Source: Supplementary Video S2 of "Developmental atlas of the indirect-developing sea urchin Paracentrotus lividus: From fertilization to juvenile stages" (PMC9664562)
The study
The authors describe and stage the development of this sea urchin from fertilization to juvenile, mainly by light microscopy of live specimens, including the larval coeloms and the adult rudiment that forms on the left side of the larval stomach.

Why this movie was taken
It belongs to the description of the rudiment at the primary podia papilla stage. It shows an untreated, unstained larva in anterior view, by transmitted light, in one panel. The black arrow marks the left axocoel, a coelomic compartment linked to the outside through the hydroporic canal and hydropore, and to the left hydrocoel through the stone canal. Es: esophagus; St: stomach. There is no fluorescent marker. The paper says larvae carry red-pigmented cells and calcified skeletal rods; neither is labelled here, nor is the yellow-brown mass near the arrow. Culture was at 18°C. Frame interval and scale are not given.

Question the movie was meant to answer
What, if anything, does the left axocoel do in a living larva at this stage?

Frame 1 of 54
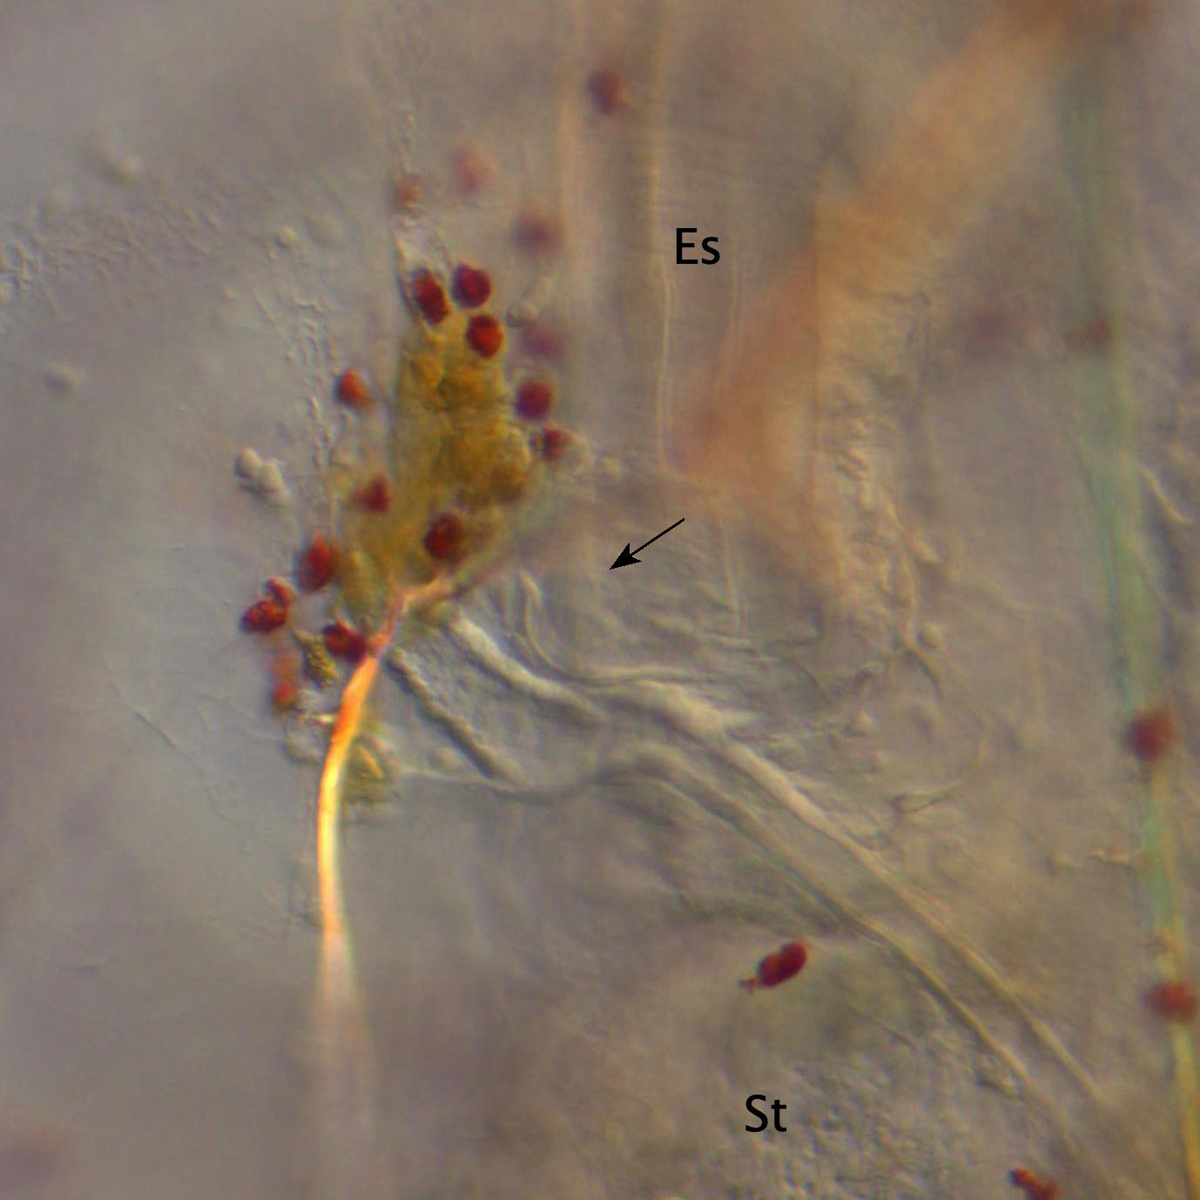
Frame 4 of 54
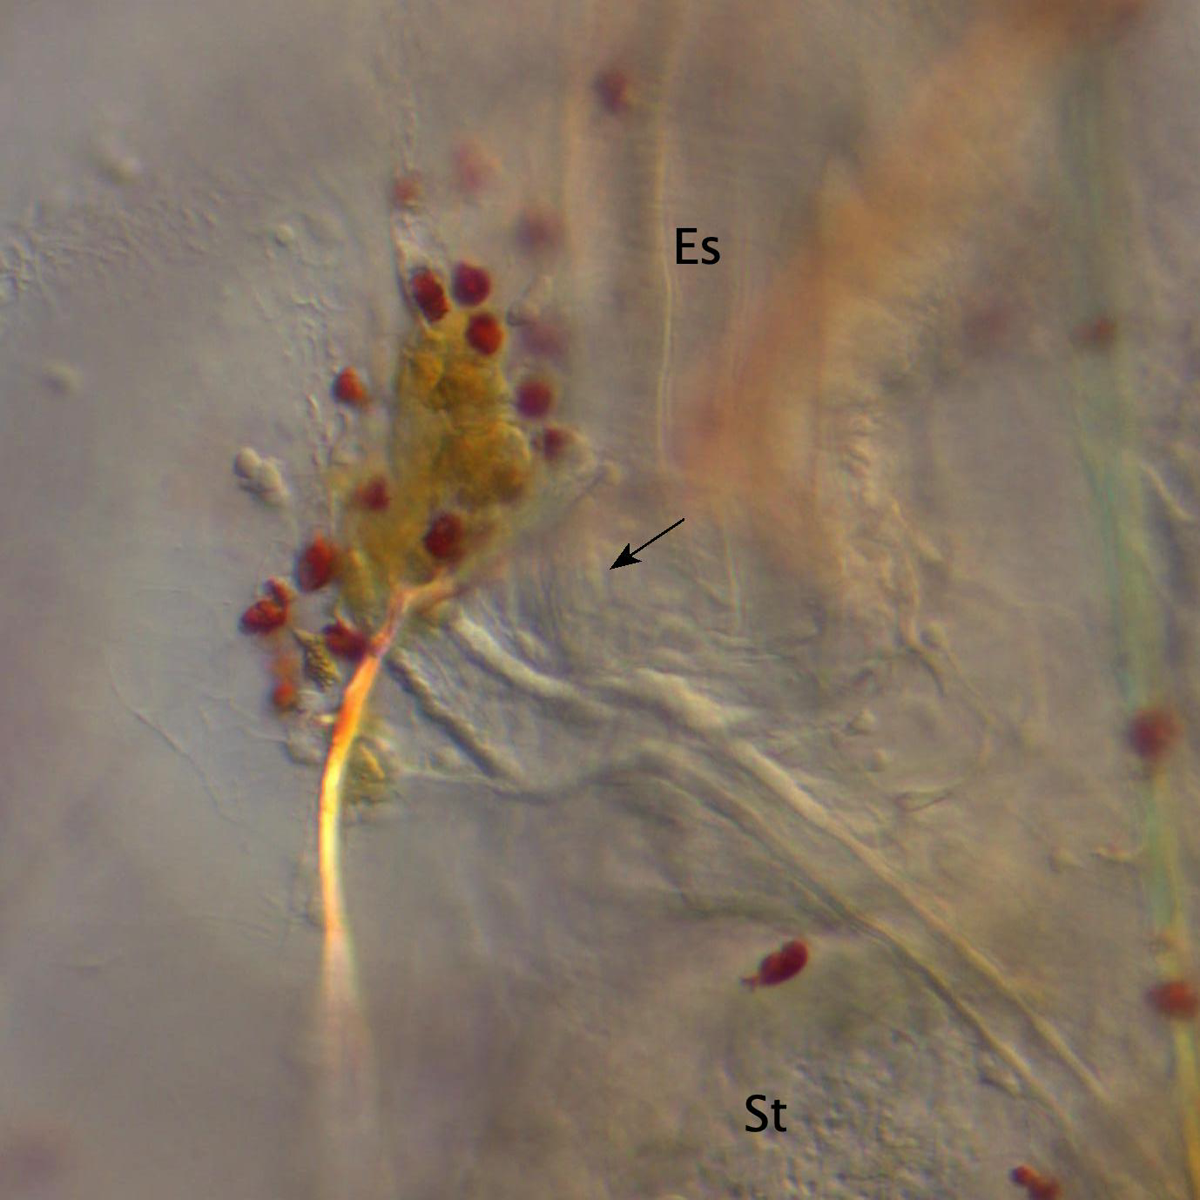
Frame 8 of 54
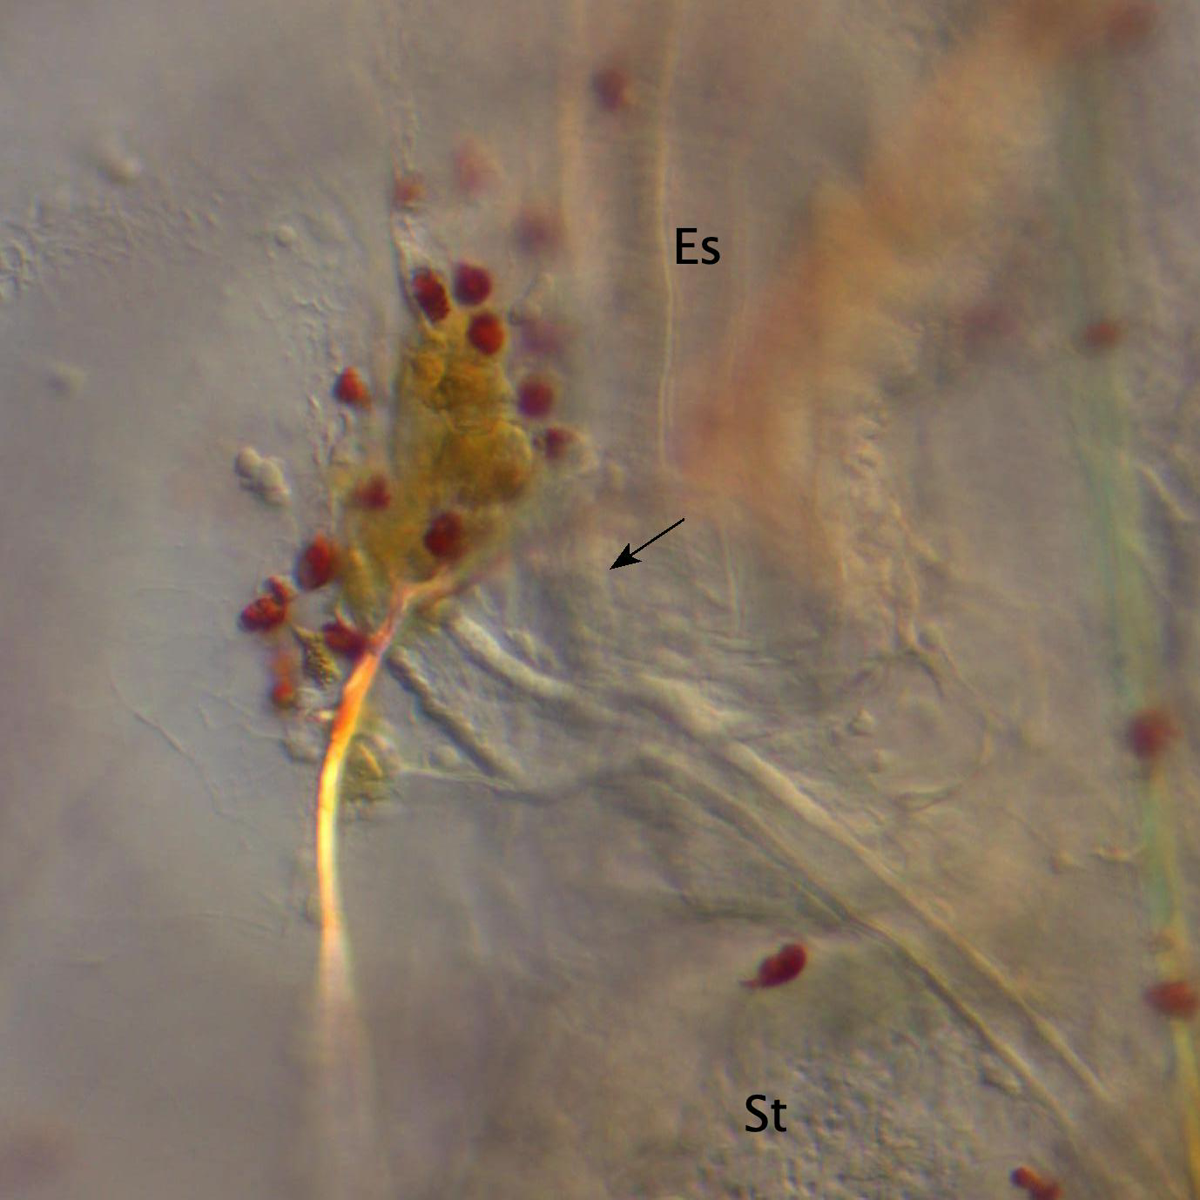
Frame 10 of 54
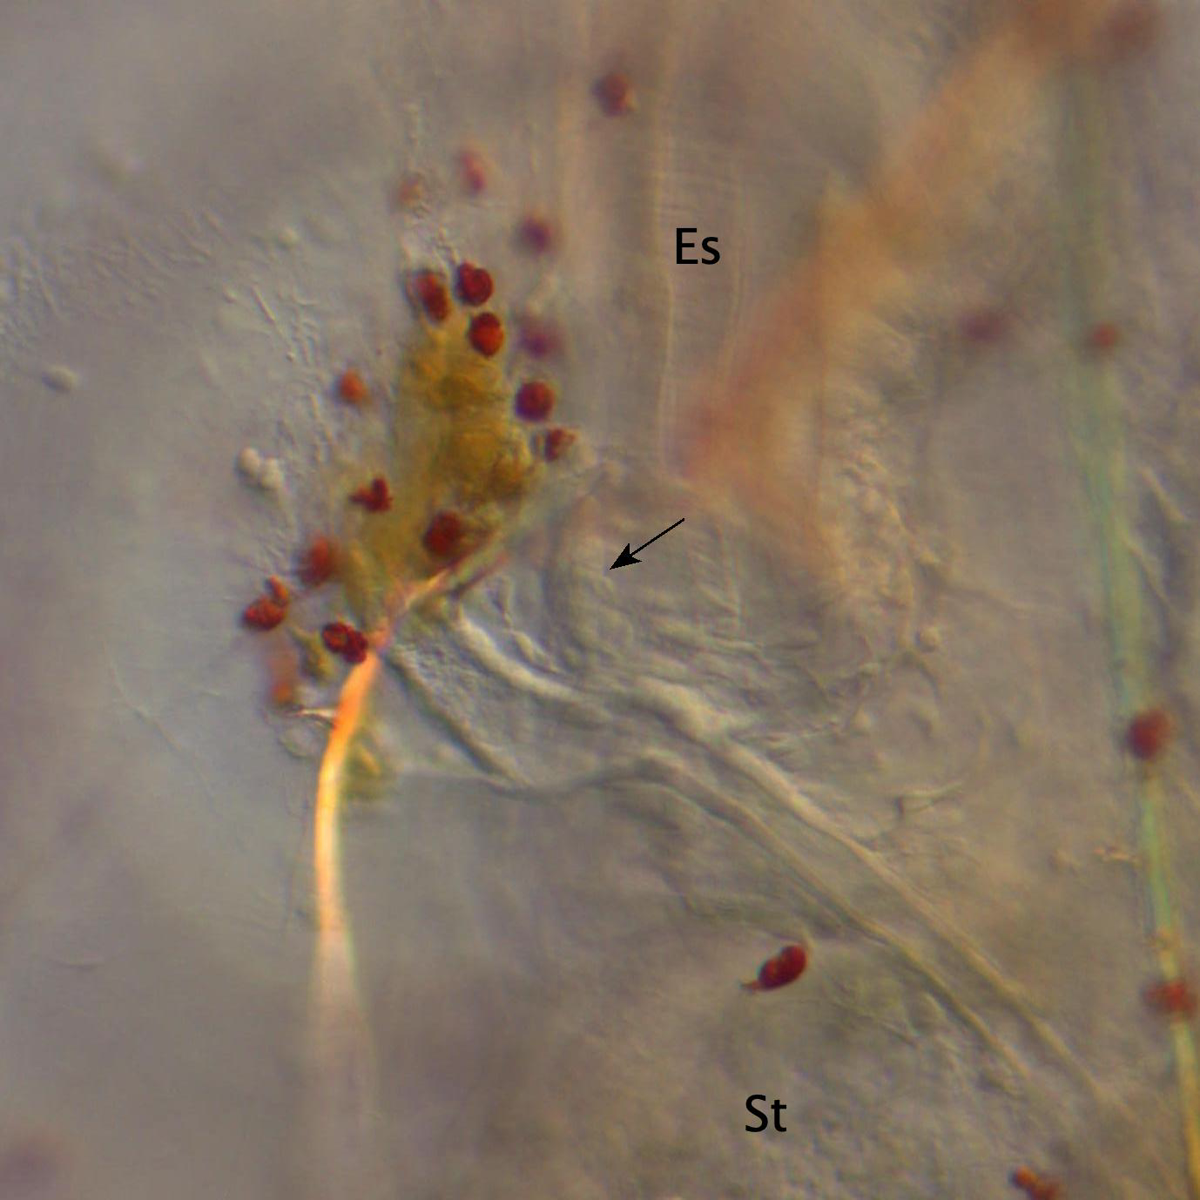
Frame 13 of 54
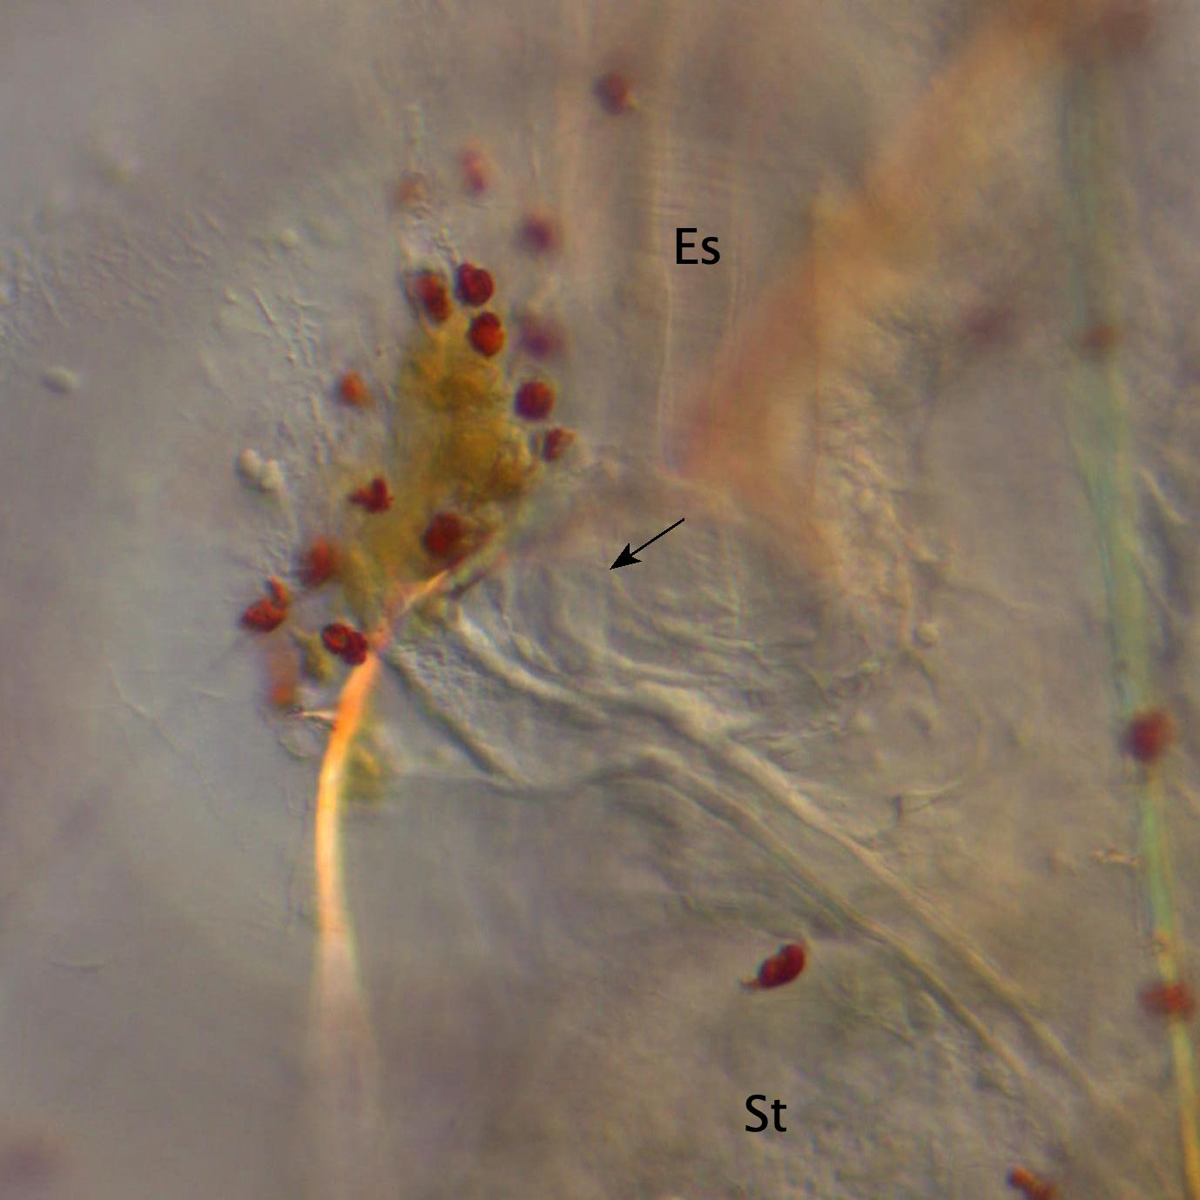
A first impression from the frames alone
The left axocoel region pulses with near-constant timing, about one cycle per fifteen frames. Seen: the wall is a crisp outward arc in frames 1-2, 16-17, 31-32 and 46, and a soft inward edge in frames 7-8, 22-23, 35-38 and 52-54. That is three full cycles and the start of a fourth. The rod, pigmented cells and long stomach contours move far less. Inference: such even spacing suggests a pacemaker in the coelomic wall or a fill-and-release oscillator. No contractile cells, calcium signal or flow are visible. The pulse is probably what the authors meant to show, so the open part is how the timing is set.

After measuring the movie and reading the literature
Larval water-pump sac beats regularly
In one living sea urchin larva, the wall of a fluid-filled sac that the authors already call a pump swings about once every 15 movie frames for three complete beats, and in each beat nearby tissue on one side changes a few frames earlier.

Untested, and not testable here: whether the wall contracts, what times it, and which way water flows. There is one larva, three complete beats, and no frame interval.

The left axocoel is a small fluid sac linking the larva's outside pore to the water vessels of the future adult. The first reader saw its wall pulse about every 15 frames. That is correct. After registration on the pigmented mass, the wall swings about 48 px, is leftmost at frames 1, 15-16, 30-31 and 46, and its position correlates 0.90 with itself 15 frames later. A period scan selects 15.0 frames. Esophagus, stomach, pigment and background show no positive similarity at that lag. Against complete independence, the rod shows a weak rhythm and some tissue shifts of 9 px or less fit a 15-frame sinusoid moderately. One jump at frames 9-10 exists, but no flicker, codec rhythm or looping that could make the beat.

'Near-constant' is only partly right. Upward crossings are 15.4, 15.0 and 16.1 frames apart, but downward ones 15.4 and 12.6.

The beat also has a spatial order. In 3 of 3 beats, tissue left of and below the bright band changes first (8.5, 24.5, 39.5), then the sac's left edge (12.5, 27.5, 42.5). The 3-4 frame lead survives each of four registration choices. Against it: beat 1 overlaps the jump, leaving 2 of 3 clean; the left edge has small bumps at the same time as the left tissue; and that tissue changes brightness, so a focal-plane effect is about as likely as a travelling contraction.

The driver cannot be told. Three beats do not separate a pacemaker from filling and release. No axocoel muscle was reported in the figures and passages examined; the lumen is ciliated. The beating sac could instead be the neighbouring dorsal sac and head process, muscular and pulsatile in adult urchins. Water entry is the authors' statement; a review argues for outward flow through the larval pore.

The paper already reports the main event as 'Axocoel pumping'. I found no period or order of motion in the parts examined. Videos 3 and 4 show no 15-frame rhythm but lack the axocoel and a time base. The finding is real, mostly already in the source; what is left is a three-beat lead in the order of motion.

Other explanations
1. The beating sac is the dorsal sac/head process, the echinoid 'heart' beside the madreporic ampulla, and the axocoel moves passively. About 30%, overlapping with the best explanation. For: in adults the dorsal sac (right axocoel derivative) has muscularised epithelium and the head process is pulsatile. Against: the authors' arrow; adult anatomy is not shown to be in place in this larva. Test needed: focal stack or label separating the compartments; not possible here.
2. Passive fill-and-release or ciliary filling. About 15%. For: axocoel, hydroporic canal and stone canal lumens are ciliated. Against: a brisk ordered stroke is less expected from cilia alone (inference).
3. Gut or body-muscle twitches pushing the sac. About 10%. For: weak period-15 component in the rod and in stomach and band shifts. Against: amplitude is a tenth or less to a fifth of the wall's; esophagus, stomach and right side show no positive lag-15 similarity; slow drift is irregular.
4. Focus, compression or looped-movie artefact. Under 3%.
5. For the lead only: tissue crossing the focal plane, not a travelling contraction. About 50%. For: the left patch changes brightness transiently as it 'moves', and the left edge has a simultaneous small bump.

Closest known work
Nearest: PMC9664562 (opened; source): same movie, names the pumping. Left as new: only the period in frames and the order of motion, from 3 beats of 1 larva.
PMC2701938 (opened): adult axial complex; muscular dorsal sac, pulsatile head process and pulsating vessel beside the left-axocoel-derived ampulla. Same region and pulsation; differs in being adult anatomy, with no larval beat in the passages read.
PMC12113024 (opened): reviews larval left coelom, pore canal and hydropore as a metanephridium with outward ciliary flow; differs in flow direction, no larval pulsation in the passages read.
PMC4055376 and PMC4250057 (opened): S. purpuratus staging and injection; no match for pulsation, contraction, axocoel or hydropore.
PMC4810744 (opened): coelom development; no pulsation match.
From memory, not tested: older monographs (Bury, MacBride) describe a pulsatile madreporic vesicle in echinoderm larvae; if so, the pulsation itself is long known.

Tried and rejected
- Codec rhythm, exposure or looping as source: rejected.
- Whole-larva drift as source: rejected as main cause; weak shared motion remains.
- Matching the beat to coelomocyte and podium motion in Videos 3 and 4: no 15-frame rhythm; inconclusive without frame intervals; optical-flow averages too noisy to use.
- Strictly equal timing of both halves: not supported, 12.6-frame interval.
- Automatic wall tracking gave spurious crossings (intervals 5.4, 9.7, 1.1); extremes and the image component used instead.
- The phase map assumes a 15-frame period and replaces the step at the frame 9-10 jump by interpolation, so it illustrates the order and is not an independent test.

